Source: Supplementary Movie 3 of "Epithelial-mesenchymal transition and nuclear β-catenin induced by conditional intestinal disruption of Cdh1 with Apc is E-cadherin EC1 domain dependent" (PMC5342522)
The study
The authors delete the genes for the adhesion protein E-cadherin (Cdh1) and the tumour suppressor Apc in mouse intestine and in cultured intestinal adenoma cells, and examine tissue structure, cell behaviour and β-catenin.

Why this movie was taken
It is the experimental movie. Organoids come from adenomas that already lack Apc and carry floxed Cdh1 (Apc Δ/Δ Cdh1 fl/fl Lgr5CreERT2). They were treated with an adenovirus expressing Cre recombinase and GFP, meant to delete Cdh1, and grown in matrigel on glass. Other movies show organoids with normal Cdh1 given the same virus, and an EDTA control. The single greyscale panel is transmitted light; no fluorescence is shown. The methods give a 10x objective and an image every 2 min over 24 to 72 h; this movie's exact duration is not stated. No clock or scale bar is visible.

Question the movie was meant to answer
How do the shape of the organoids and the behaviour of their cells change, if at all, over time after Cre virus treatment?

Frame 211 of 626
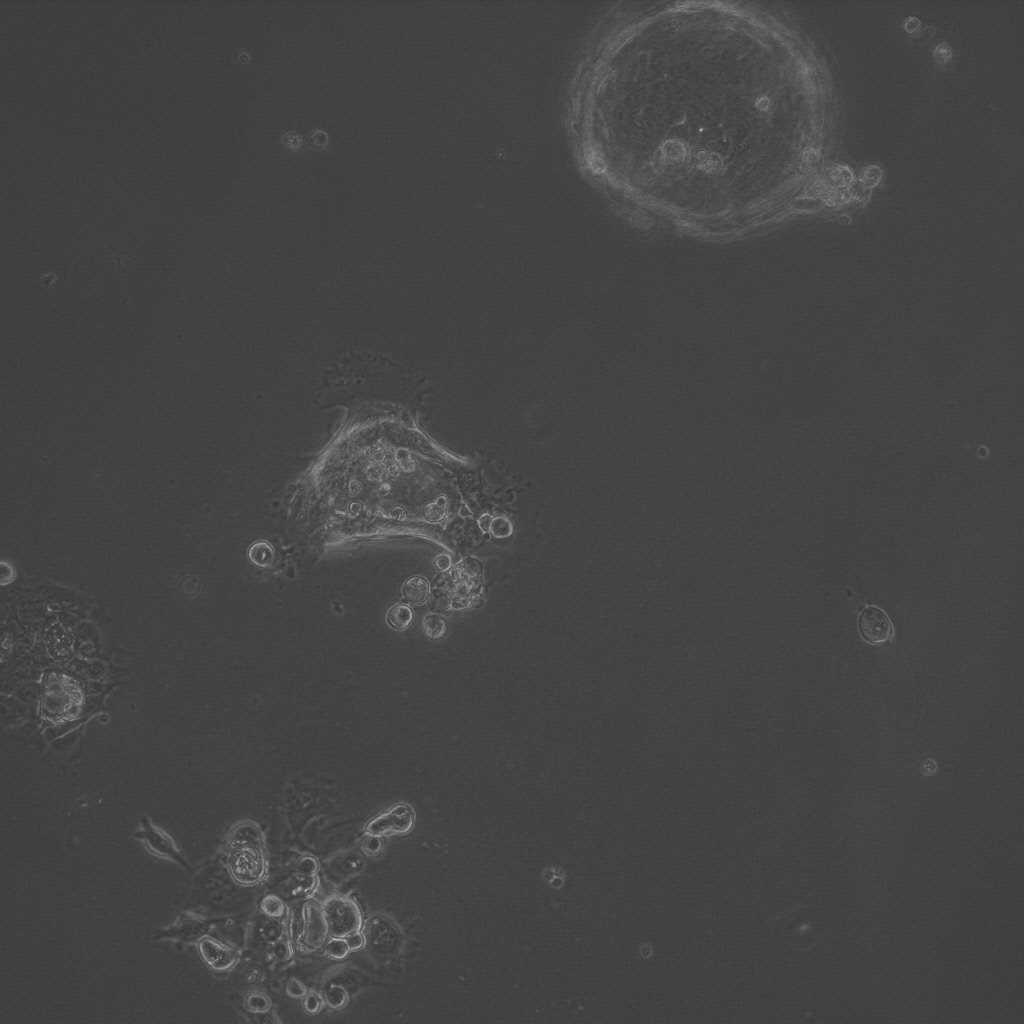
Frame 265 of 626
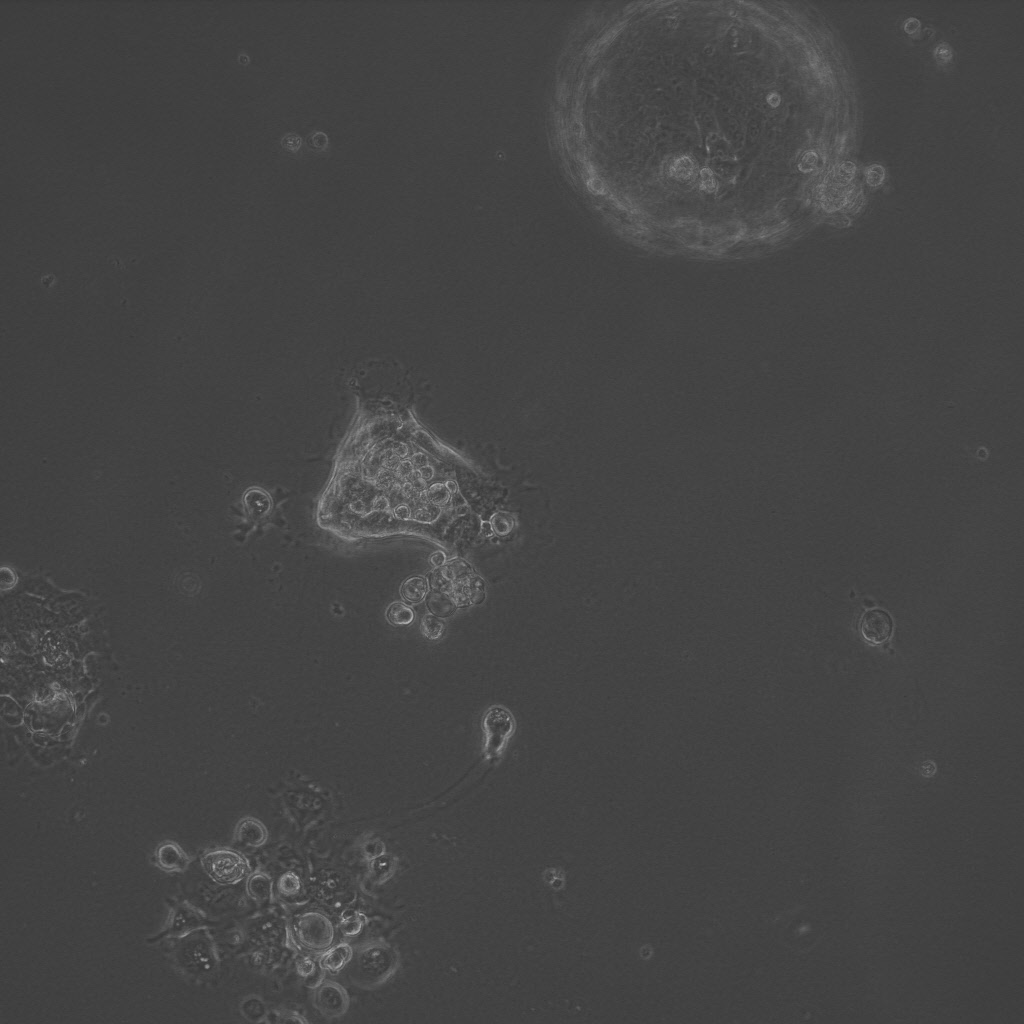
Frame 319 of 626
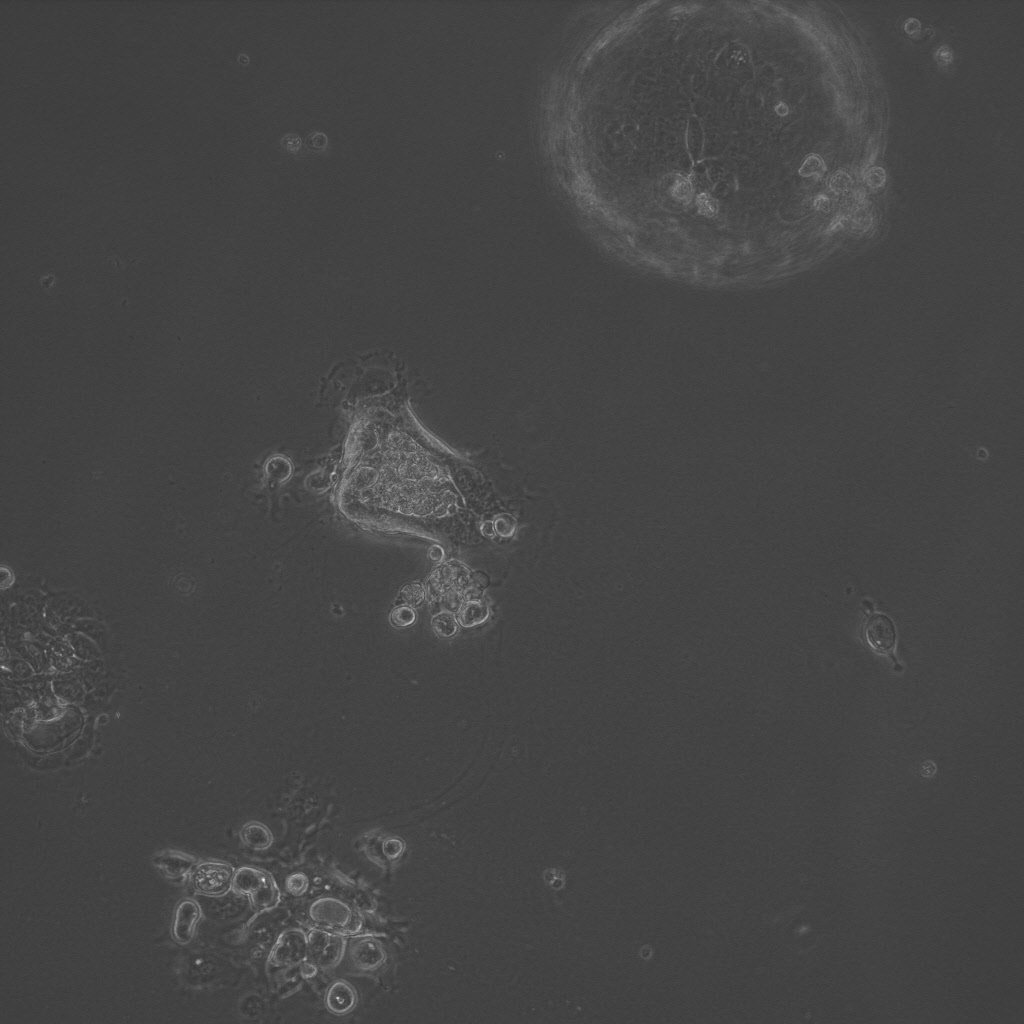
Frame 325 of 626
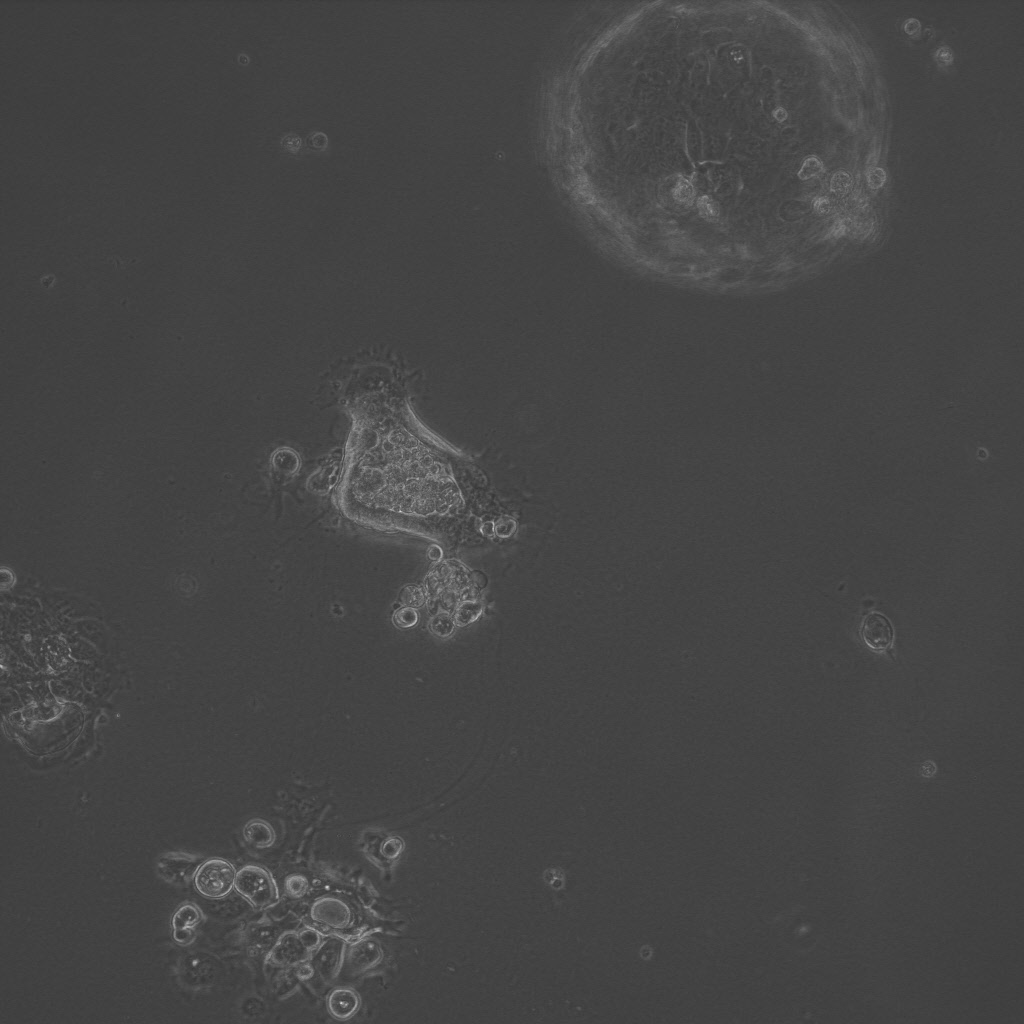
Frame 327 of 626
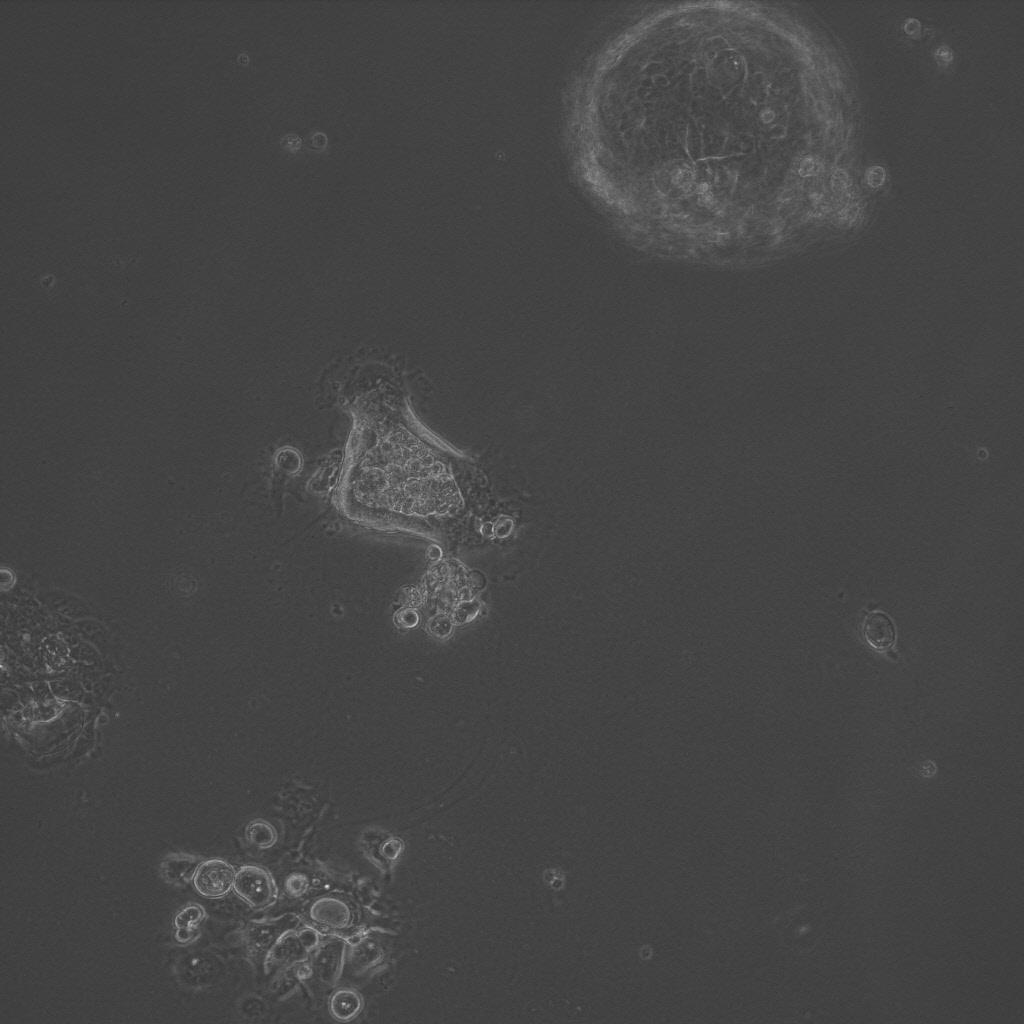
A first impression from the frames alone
A branching thin line grows across the cyst during swelling, then reorients as the cyst bursts. Seen: before the second collapse, short bright marks beside the inner rounded bodies (about 197-214) lengthen into branched, sharply defined lines (232-325). At 327 the main line runs in a different direction, and it shortens afterwards. A similar line shows near 500 and a long thread appears at 607-625 during the last refilling. The notes describe only a crease that lengthens on deflation, but here the line builds up while the wall is being stretched, which a slack fold does not explain. Inference: it could be cell borders opening under tension and marking the future leak, a fold anchored at a cell-extrusion site, or a cell drawn out into fibres on the wall. If it is an opening junction line, it would be a visible precursor of rupture.

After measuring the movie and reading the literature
Lines on a swelling cyst may be cell outlines
On one swelling intestinal tumour cyst, bright lines became longer during one of its fillings; they look like outlines of a few large cells, did not turn when the cyst suddenly shrank, and could not be shown to mark where it leaks.

What decides the claim could not be tested: this transmitted-light movie has no membrane marker, no depth and no lumen dye. What follows concerns one cyst and one measured filling phase.

The cyst fills slowly and shrinks abruptly three times, at 171-173, 325-329 and 423-425. The first reader saw a branching line grow before the second shrinkage, swing as the cyst burst, and perhaps mark the leak.

The growth is there. Beside the rounded bodies, short marks become sharp branched lines. The upright run rises from 18 to 40.5 px and the horizontal from 11 to 25.5 px, while two control strips do not rise. It is untidy: the upright run drops to 8 px at frame 301, the horizontal was already 24-28 px just after the first collapse, and a cruder ridge measure found no trend.

The swing is not there. The horizontal branch was bright before the collapse, and three uprights at about x=686, 702 and 726 keep their places through it. The horizontal one brightens and lengthens for two kept frames, then shortens, which I read as a brief crease.

Enlarged, the lines enclose cell-like shapes beside a finer mosaic. My preferred reading is a few large, flattened cells in or on the wall. The authors' fixed Ad-Cre cyst in Supplementary Fig. S9a shows such a patch. That these lines are the same kind of cell is inference.

The leak reading is weakened. Spaces between lines do not close when pressure is lost. The fitted contraction is nearly equal in both directions and centred near the middle of the face. Lines are present between collapses, and the pattern differs at each. By eye, comparable bars and arcs appear before two of two examined collapses in one control cyst. Some results point the other way: displacement near the line fits less well in two of four collapse intervals, the fit drops many points, and local spacing shrinks less than the face, which could mean the lines lie on something outside the wall. A pinhole leak would escape these tests.

The passages read in the paper use the movies for dispersal and motility and do not discuss swelling or lines. Fig. 4 and S9 were viewed; S8 and S10-S12 were read only as captions. Stretched epithelial cells under pressure are known from domes (PMC10329037). What remains is modest: outline-like lines lengthen in one filling of one cyst. A membrane reporter with confocal depth and a lumen dye would separate cell borders, folds and an outside cell.

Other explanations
1. Junction opening that marks the leak (about 7%). For: the lines lengthen before 1 of 1 collapse measured, and some bright lines or marks lie near the rounded bodies before all 3 collapses; displacement misfit near the line is above the fitted-point median at 325-327 (2.4 against 1.6 px) and 423-425 (2.4 against 1.1 px), though not clearly at 171-173 (1.0 against 1.3) or 327-329 (1.3 against 1.3). Against: lines are also present between collapses, and the pattern differs at each; upright spacing does not close on pressure loss; the fitted contraction is nearly isotropic (-12/-13%, then -9/-9.5%) towards (693,118) and (708,119), near the face centre, and the other collapses have centres (690,101) and (712,126). Limits: the fit kept only 62 of 109 points at 325-327 and 78 of 179 at 423-425, and a pinhole leak need not move its centre. Weakened, not excluded.
2. Fold or crease anchored at a shedding site (about 18%). For: horizontal line longest for two kept frames at collapse; crease-like arcs in other2. Against: growth during stretch, cell-like outlines.
3. Spindle cell or processes between cyst and glass (about 12%). For: motile spindle cells elsewhere in the movie; local spacing shrank less than the face. Against: no cell body seen arriving; the line junction and rounded bodies move inward at collapse.
4. Focus, drift or display artefact (about 3%). Fitted strain is near zero for 323-325 and controls do not rise, but contrast may still depend on the wall passing through focus.

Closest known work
Nearest opened: PMC5342522 (source). Same: Ad-Cre adenoma cysts with a patch of large E-cadherin-low cells (S9a). Differs: fixed, no time course. Left as new: only that such outline-like lines lengthen in one filling of one cyst.
PMC10329037 (opened, passages): pressurised epithelial domes with cells mostly elongated along maximum stress; engineered domes, no leak precursor.
PMC5833359 (opened, passages): Apc-mutant organoids form polarised spherical cysts; returned passages have no surface lines or collapse.
PMC6773445 (not opened, abstract): pressure feedback in otic vesicle size.
PMC7326957 (not opened): its reference list names Casares 2015 on hydraulic fracture during epithelial stretching, a lead I could not open.
My 9 searches returned no paper on lines foretelling rupture in such organoids; that is a limited search.

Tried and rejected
General ridge length in a box: no trend; contaminated by rounded bodies, replaced by oriented corridors after a first script failed. Texture-based cyst area: unreliable when the rim is faint; edge positions used. Search for off-centre recoil towards the line: none in the fitted centre, though local misfit was raised in 2 of 4 collapse intervals. The 607-625 thread is beaded, ends in a round body near (748,260), and lies elsewhere; not counted as the same line. Lines near 500 belong to a shrunken, wrinkled cyst, where long ridges also appear in the control strips; not evidence for stretch-induced growth.

